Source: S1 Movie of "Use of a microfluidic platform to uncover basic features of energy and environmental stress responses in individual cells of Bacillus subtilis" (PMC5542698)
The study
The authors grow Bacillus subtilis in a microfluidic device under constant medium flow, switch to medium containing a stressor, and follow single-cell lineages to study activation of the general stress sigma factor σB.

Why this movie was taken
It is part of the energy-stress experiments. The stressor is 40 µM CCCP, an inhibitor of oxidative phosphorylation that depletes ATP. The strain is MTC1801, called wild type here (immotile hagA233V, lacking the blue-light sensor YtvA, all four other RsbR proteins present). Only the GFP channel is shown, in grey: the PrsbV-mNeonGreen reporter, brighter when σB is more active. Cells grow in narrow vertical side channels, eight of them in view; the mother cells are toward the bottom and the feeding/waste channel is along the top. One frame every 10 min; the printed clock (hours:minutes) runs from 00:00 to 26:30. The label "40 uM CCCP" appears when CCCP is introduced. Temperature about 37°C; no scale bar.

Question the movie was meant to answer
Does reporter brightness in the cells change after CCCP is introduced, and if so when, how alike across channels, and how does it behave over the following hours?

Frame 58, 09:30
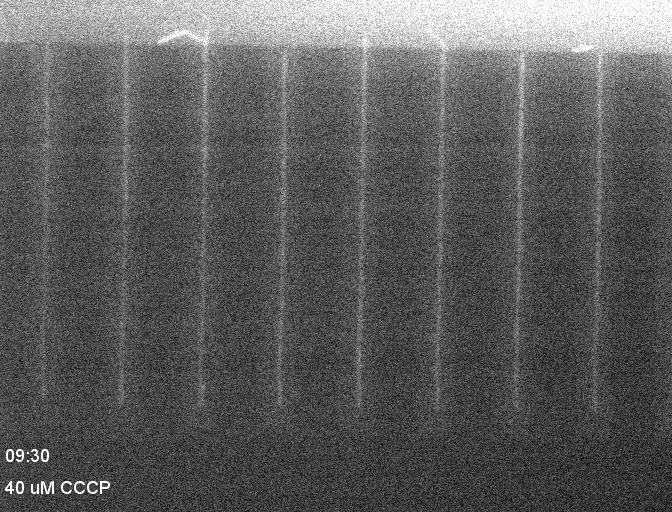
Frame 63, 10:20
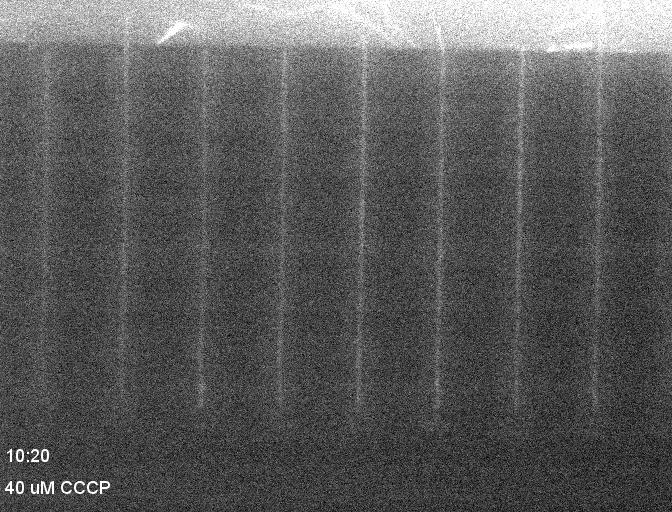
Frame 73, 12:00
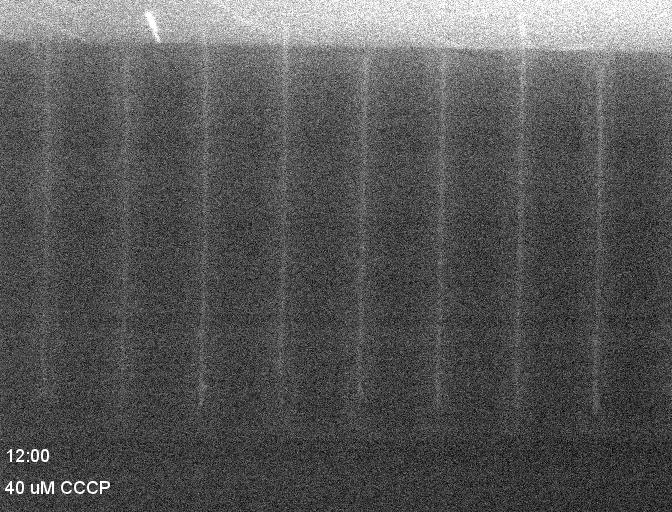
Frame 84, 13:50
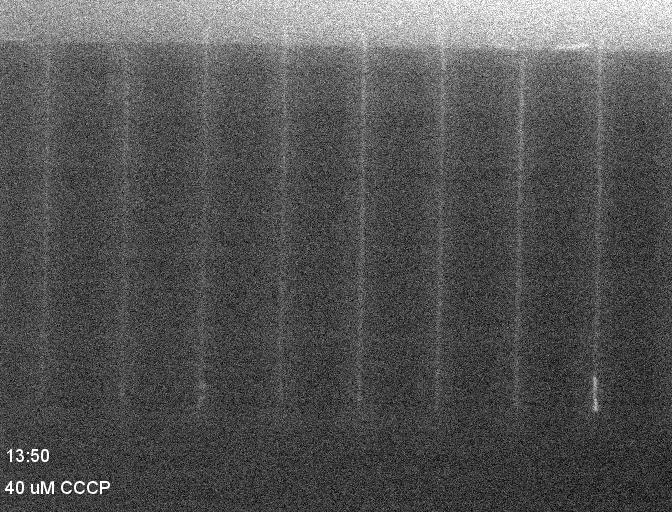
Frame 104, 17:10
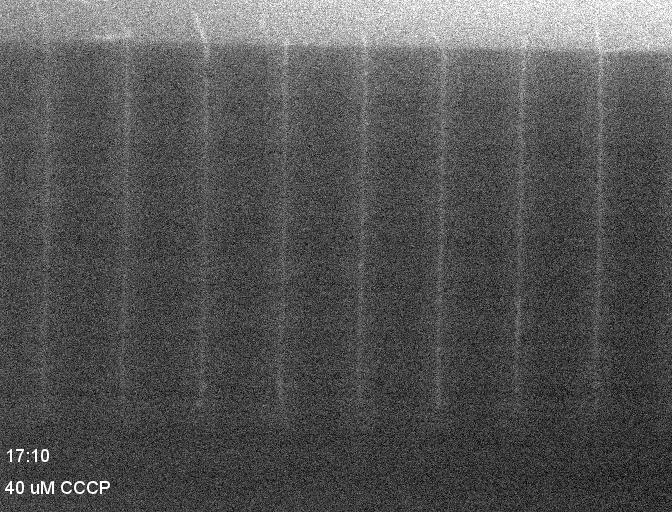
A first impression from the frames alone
Two mother lineages make strong σB reporter for about 40-80 minutes, then vanish in place. Frames: only the innermost cells brighten while outward neighbours stay dim. The eighth file's bright stretch lengthens about 1.5-fold in 50 min, against roughly threefold for a 30-min doubling. Its inner half then disappears one frame before its outer half, and the sixth file's closed end empties between 15:20 and 15:30. Both spaces later refill. Knowledge: mNeonGreen is stable, so switching off PrsbV cannot erase it in 10 min. Inference: the cells lysed or leaked one after another. The sequence of slow growth, σB output and stepwise loss of relatives fits energy failure, membrane injury, or an inherited lytic programme such as prophage or toxin induction, with σB marking failing cells rather than being a random harmless pulse. Two cases cannot separate these.

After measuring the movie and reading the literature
Some mother cells brighten, then vanish in place
In two of eight channels of this movie the innermost bacteria lit up their stress reporter for about 30 to 80 minutes and then lost it without moving, probably by dying; other end cells were lost without lighting up or lit up without being lost, and the paper's Methods already mention death-linked peaks and say they were removed.

What cannot be tested comes first. The movie has only the reporter channel, so death itself, its cause and whether the light is true σB output are untested.

What is seen is sound in two of eight files. In the eighth, the end cells rise from about 30 to 58 grey levels in 70 minutes while the rest of the file stays near 20. The bright stretch grows 1.7-fold in an hour, where the paper's mean division time predicts about 2.5-fold or more. Its inner part then fades over two frames, first to about the level of a dim cell, and the outer part, unmoved, disappears one frame later. In the sixth, the end climbs to 60 by frame 93 and is empty in frame 94; its clearly bright time is about 30 minutes. Both spaces refill. No frames are repeated and neighbouring files do not change. Lysis or leakage is the best reading, about 0.8, because a stable protein should not fade in ten minutes and no bright cell is seen travelling out.

The wider reading, that σB marks failing cells, is not established. Of ten automated end losses outside the shared response in five movies, two were strongly bright, one marginal and seven dim. Of fifteen bright closed-end runs outside it, three ended in clear loss, three in weak or ambiguous loss, one was a swollen clump of another form, and eight showed no loss. Bright frames are rare, 1.25 per cent, which hints at some association, but dim losses are harder to find and the detector is noisy. A 25 µM cell stayed bright for over three hours before its signal went.

CCCP is not required for end loss, by one clear case before CCCP in this movie. For brightening plus loss without CCCP there are only weak events, one early in the 25 µM movie and one or two under DMSO. A specific energy-failure cause is neither shown nor excluded, and a prophage or toxin cause has no evidence either way. Slower growth probably adds to the brightness; an estimate suggests it is not all.

The source paper already says it. Its Methods state that spontaneous deaths and other anomalies were associated with spurious reporter peaks and were removed by hand. Fig 2B shows only curated lineages, 29 of 53 at 40 µM. The group repeated the sentence in 2022. What is left is the timing and order in two files, one of them a stepwise pair. I score it as a known curation note. The authors' uncurated red-channel data, with a σB mutant, would settle the rest.

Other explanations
Not mutually exclusive, so these do not sum to one. (1) A harmless pulse followed by unrelated loss: 0.3. For: 8 of 15 bright runs without loss, 7 of 10 detected losses dim. Against: bright frames are only 1.25% of frames outside the response (69 of 5520) yet both late losses here were bright; detection favours bright losses. (2) Washed or slid out: 0.1. Against in file 8: outer part unmoved, no bright cell seen travelling. A fast exit between frames (10 min) cannot be strictly excluded, and the 25 uM file 5 space was occupied again in the next frame. (3) Light not due to sigmaB (autofluorescence, shape or focus): 0.25; untested, and the authors call such peaks spurious. (4) Slower growth concentrating a stable reporter: contributes; alone 0.15. File 8 integrated signal rises 388 to 1698 in 70 min, about 19 per min, against about 6 per min estimated for an average cell; this depends on the threshold and on linear display. (5) CCCP energy failure as the specific cause: 0.15; no rate with and without CCCP could be measured from so few events. (6) Prophage or toxin programme: untested, no evidence either way.

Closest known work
Nearest: PMC5542698 (opened), same data; states that spontaneous deaths are associated with reporter peaks. Left over: only the timing and order in the 2 files here. PMC9765535 (opened): repeats the same sentence with a new device and laboratory, no analysis in passages read. PMC10900884 (opened): same platform, passages read do not describe peaks before death. PMC10431680 (opened): sigmaB pulsing model, no death-linked pulse in passages read. PMC7031267 (abstract only): sigmaB pulsing in biofilms. PMC12403567 (abstract only): raising SigB or Spx rescues ComK-induced death, a different question.

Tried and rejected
Repeated frames and whole-field flashes: rejected. CCCP as a requirement for end loss: rejected by one clear pre-CCCP case; as a requirement for brightening plus loss: only weakly opposed. Loss detector, leaving out file 1 of each movie: 13 calls, 3 within the response (z 0.4, 4.2, 20.7; not counted), 10 outside. It misses 25 uM file 5 and file 6 (10->11, 143->144) and DMSO file 6 (98), and several calls are at noise level, so no p value is given. Bright without loss: DMSO file 4 (frames 20-26), 55 uM file 6 (112-125). 25 uM file 5 stayed bright at constant length for over 3 h before its signal was lost, so the lag is not fixed. Searches found no paper on sigmaB peaks before lysis beyond this group; limited to titles and abstracts.

